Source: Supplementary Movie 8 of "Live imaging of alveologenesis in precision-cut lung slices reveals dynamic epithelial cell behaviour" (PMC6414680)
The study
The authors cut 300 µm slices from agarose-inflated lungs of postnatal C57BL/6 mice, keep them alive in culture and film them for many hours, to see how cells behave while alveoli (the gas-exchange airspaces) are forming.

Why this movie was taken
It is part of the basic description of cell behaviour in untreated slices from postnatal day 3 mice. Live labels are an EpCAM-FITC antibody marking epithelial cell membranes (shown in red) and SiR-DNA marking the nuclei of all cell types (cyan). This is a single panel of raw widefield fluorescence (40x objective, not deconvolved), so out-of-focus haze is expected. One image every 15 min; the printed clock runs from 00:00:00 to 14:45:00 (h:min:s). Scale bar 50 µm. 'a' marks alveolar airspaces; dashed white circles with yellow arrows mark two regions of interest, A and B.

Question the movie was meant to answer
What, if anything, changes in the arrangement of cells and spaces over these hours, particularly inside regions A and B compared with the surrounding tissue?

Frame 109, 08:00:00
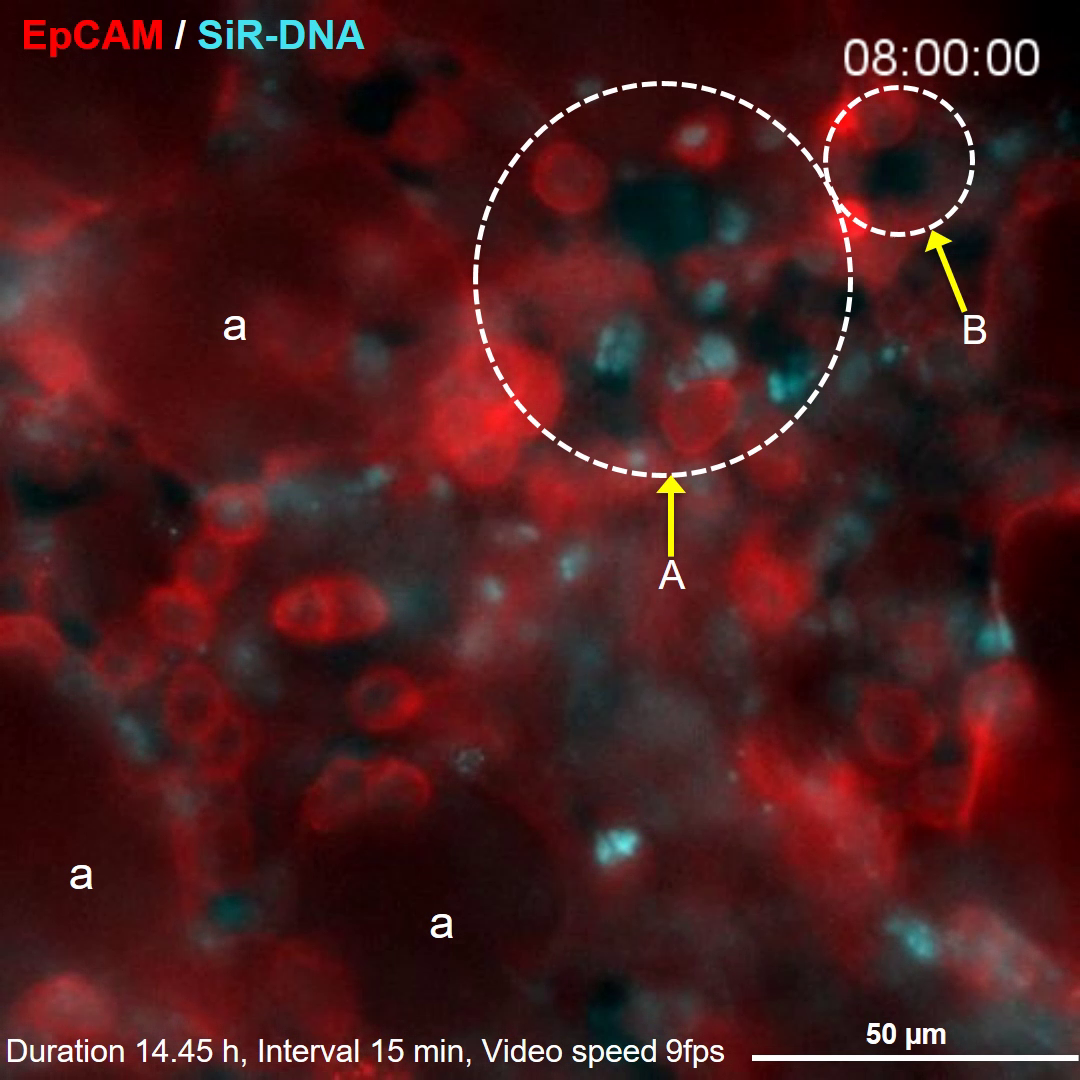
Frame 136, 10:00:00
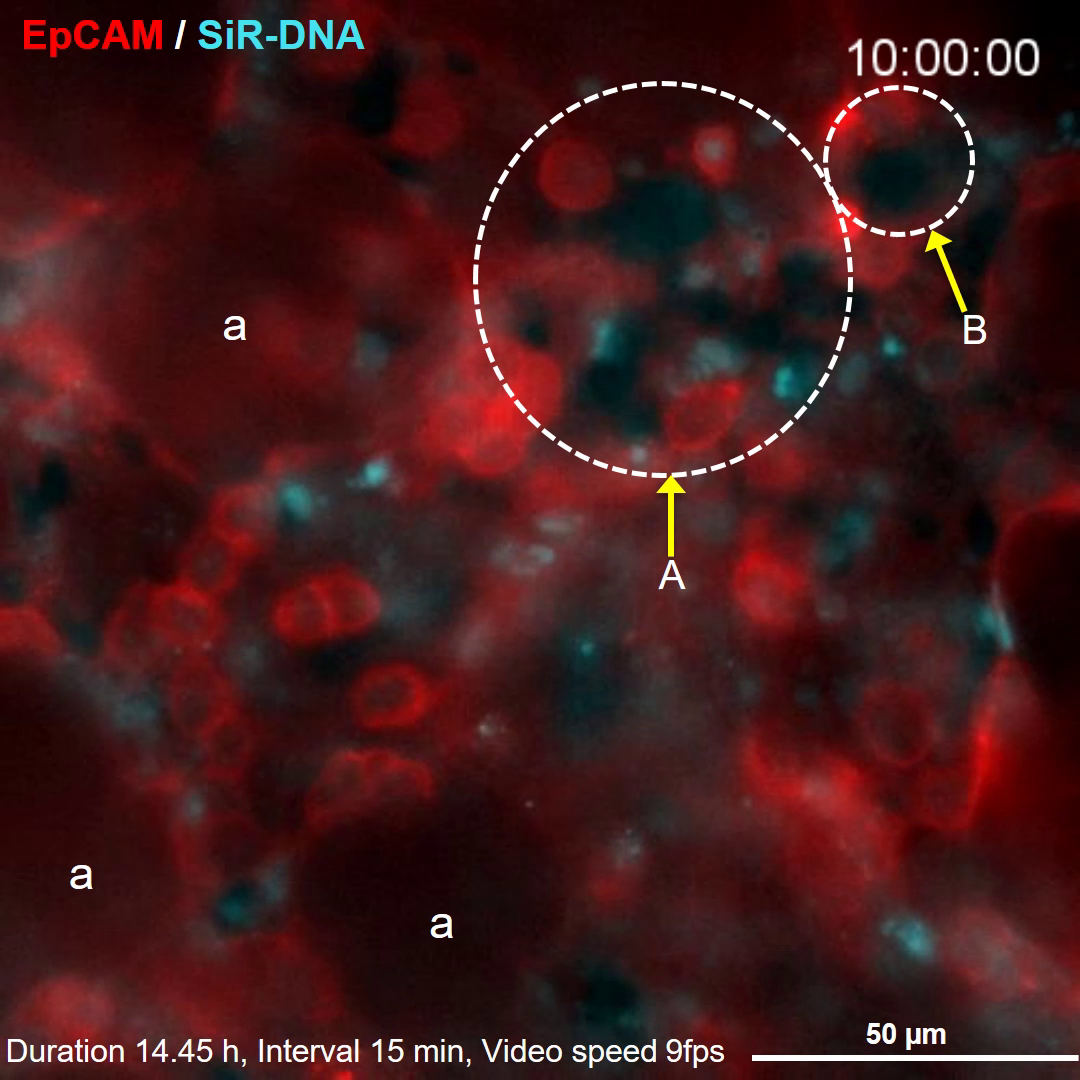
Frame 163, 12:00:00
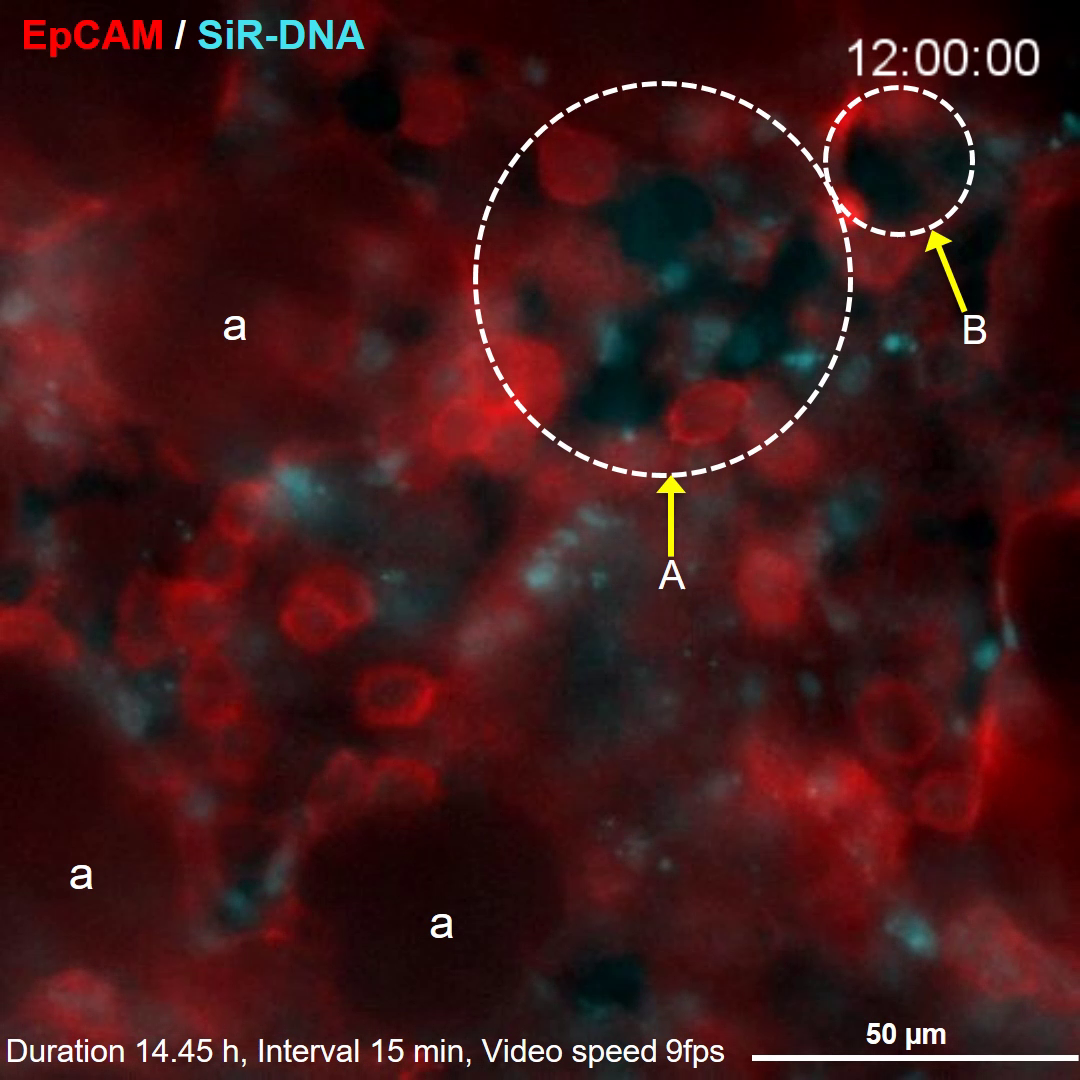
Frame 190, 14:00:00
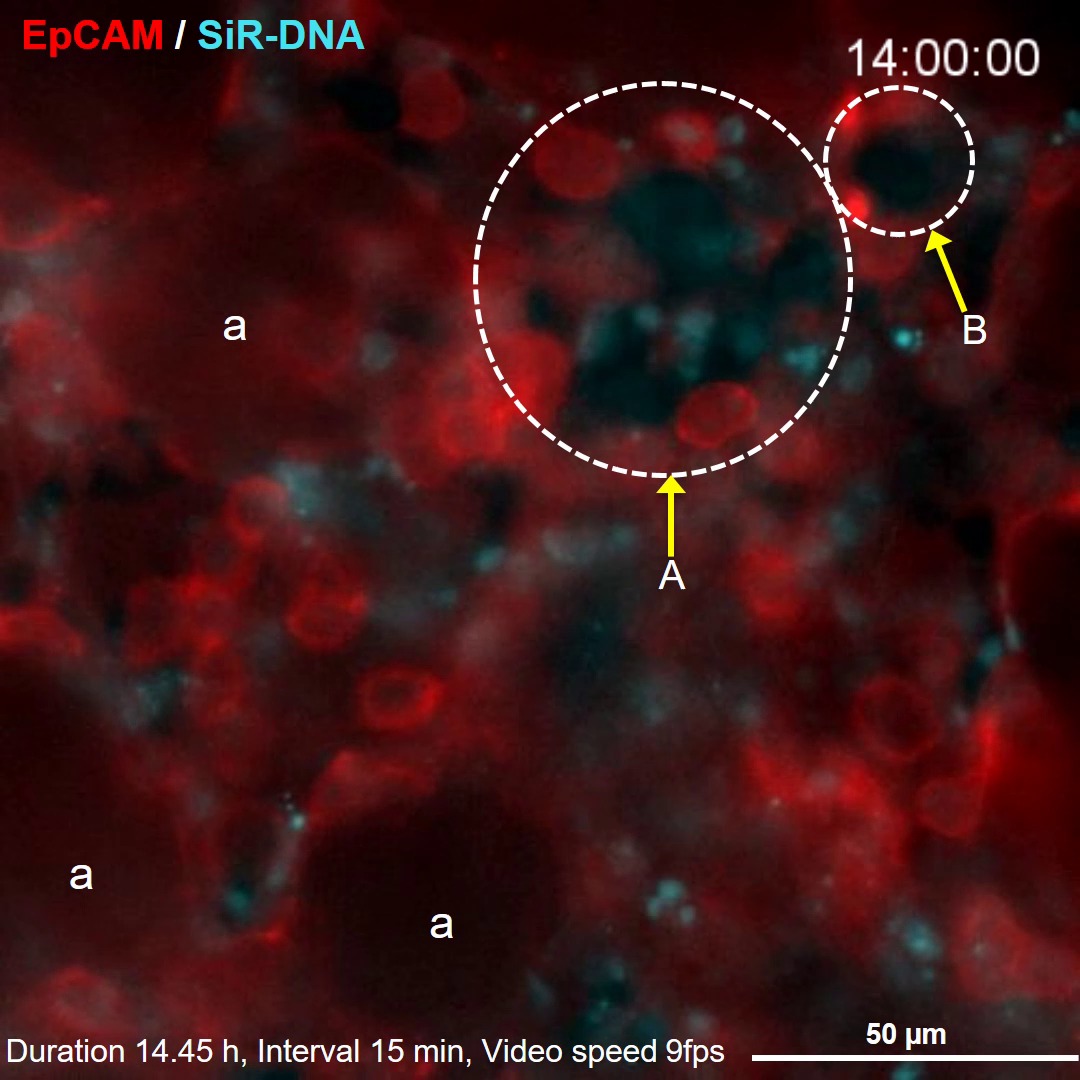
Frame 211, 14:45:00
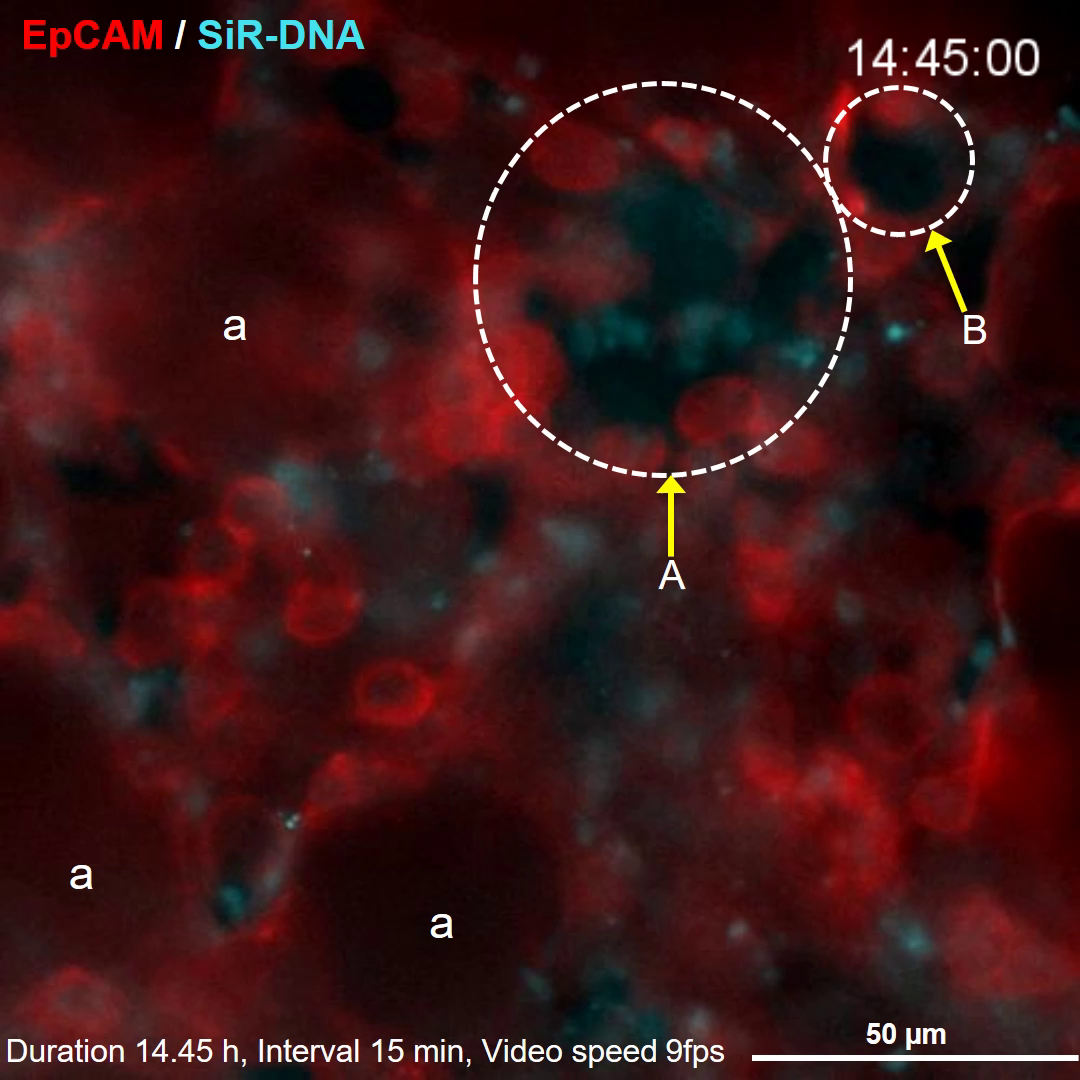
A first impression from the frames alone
A type 2-like pair rotates about a quarter turn as a unit. The boundary shared by the two cells swings by about 90° between 09:00 and 13:00 while the cells stay joined, and other EpCAM-positive cells along the wall hold position. Rotation of cell doublets is known from cultured epithelial cells, but here it occurs within lung tissue. It could reflect intrinsic cortical flow, torque from moving non-epithelial neighbours, or remodelling of the dark gap beside the pair. The turn is seen; active rotation is inferred.

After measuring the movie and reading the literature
A joined pair of lung cells slowly turns
In one living slice of newborn mouse lung, one pair of attached epithelial cells swings its shared wall by very roughly 45-90° over about four hours while the tissue around it does not turn, a kind of behaviour that a reviewer had noticed in another movie of the study and the authors acknowledged without studying it.

What could not be tested comes first. Whether the pair actively rotates needs 3D tracking, inhibitors and many doublets; this is one event in single planes. The cause is therefore open.

Two joined EpCAM-positive cells sit in the tissue above the lower airspaces. For about nine hours they lie side by side with a near-vertical shared boundary. From about 9 h the boundary leans over and is close to horizontal by 13 h, with the right-hand cell above its partner. This is 1 of 1 readable isolated doublet in the movie.

The size of the turn depends on the method. Line fits give 60-69° from 9 to 12.75 h and 72-88° by 13 h; angular cross-correlation gives 43-54° and 54-65°. About 90° is the upper end. Earlier excursions of up to about 30° came and went at 7-8 h. The window holds 17 distinct time points.

The surrounding annulus turns by about -1° and patch tracking gives about 0 to +0.6°. Field shift is at most 0.3 px per step, with no field-wide break when the pair changes. Drift or a focus jump of the whole field is therefore unlikely. Patches do move by about 10 px, and both individual-neighbour controls failed, so it is not established that other cells hold position.

The pair is not a rigid unit. Aspect ratio falls from 1.77 to 1.13 at constant area. The upper cell loses edge sharpness by 12 h and then dims, which points to tilt in depth. Similar brightness of both partners to 12 h argues against tilt as the only cause.

In Movie 3A, 1 of 3 clusters followed shows a net turn, to -64°, after a small opposite turn; the other two do not turn steadily. That is 1 of 4 independent movies opened, three of them only sampled.

A real re-orientation of the same pair is about 80% likely; coordinated motion of its own cells as main driver about 45%, against passive re-settling (35%). Type 2 identity is untested.

The behaviour is known in kind. Fig. 4 and the article passages read do not describe it, but the peer review file does: a reviewer points to rotating sphere-like groups in Movie 3A and the authors agree they had noticed such groups. Salivary microstructures of two or more cells spin in hydrogel. What is left is one measured example within lung tissue, of low interest.

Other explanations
1. Passive re-orientation by neighbours or by remodelling of the adjacent gap, about 35%. For: rounding up, single episode, gap beside the pair, patches moving 10 px. Against: annulus about 0°. Pushing by a neighbour was not measured.
2. Tilt or roll through the focal plane. As a contributor, about 65%: upper partner softens from about 11-12 h and then dims, aspect ratio falls. As the sole cause, about 12%: both partners similarly bright (raw ratio 0.90-1.11 from 9 to 12 h) while the methods give 31-60° of turn by 12 h, and projected area is constant.
3. Partner replacement, about 5%: boundary continuous in each 15 min image to 12.75 h; identity of the upper cell is less certain after 13 h.
4. Tissue rotation, stage drift or field-wide focus jump, under 5%.
5. Division-linked movement: two cells already separate at time 0 and no division seen; recent sisterhood not excluded.

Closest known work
Nearest: PMC6414680 (source; passages and peer review file opened). Same tissue, label and kind of behaviour; rotating small EpCAM+ groups acknowledged only in the review file, without measurement; this pair not named. Left as new: one measured example, with a surrounding-tissue control.
PMC6843075 (passages opened): salivary microstructures of two or more cells spin in hydrogel in either sense; beta1 integrin knockdown reduces it. Differs: culture, salivary, coordinated spinning with measured angular velocity.
PMC4686989 (passages opened): model of coherent angular motion; cites rotating cell pairs and in vivo rotations. Differs: simulation.
PMC11949025 (passages opened): 4D imaging of P5 lung slices; clustering, extrusion and flattening; the search for 'rotat' showed no passage on pair rotation.
PMC3277511 (mammary acini): not available, known only by citation in a check.

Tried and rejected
First crops showed the wrong, single cell lower down; the pair was located in a check. Lower pair as control: fit jumps between about 60-100° and 0-30°, unusable. Single neighbour as control: wanders about ±20°. Outline axis from 13 h: mask merges with an adjacent cell, discarded; the partner windows after 12.5 h in a check use fixed centres and are less reliable. Field-wide focus or stage jump at 9.25 h: not supported. Doublet-rotation searches returned mostly irrelevant papers, so finding no lung example is weak evidence. One number in my first draft (57-88° by 13 h) mixed two series; within-series it is 72-88°.

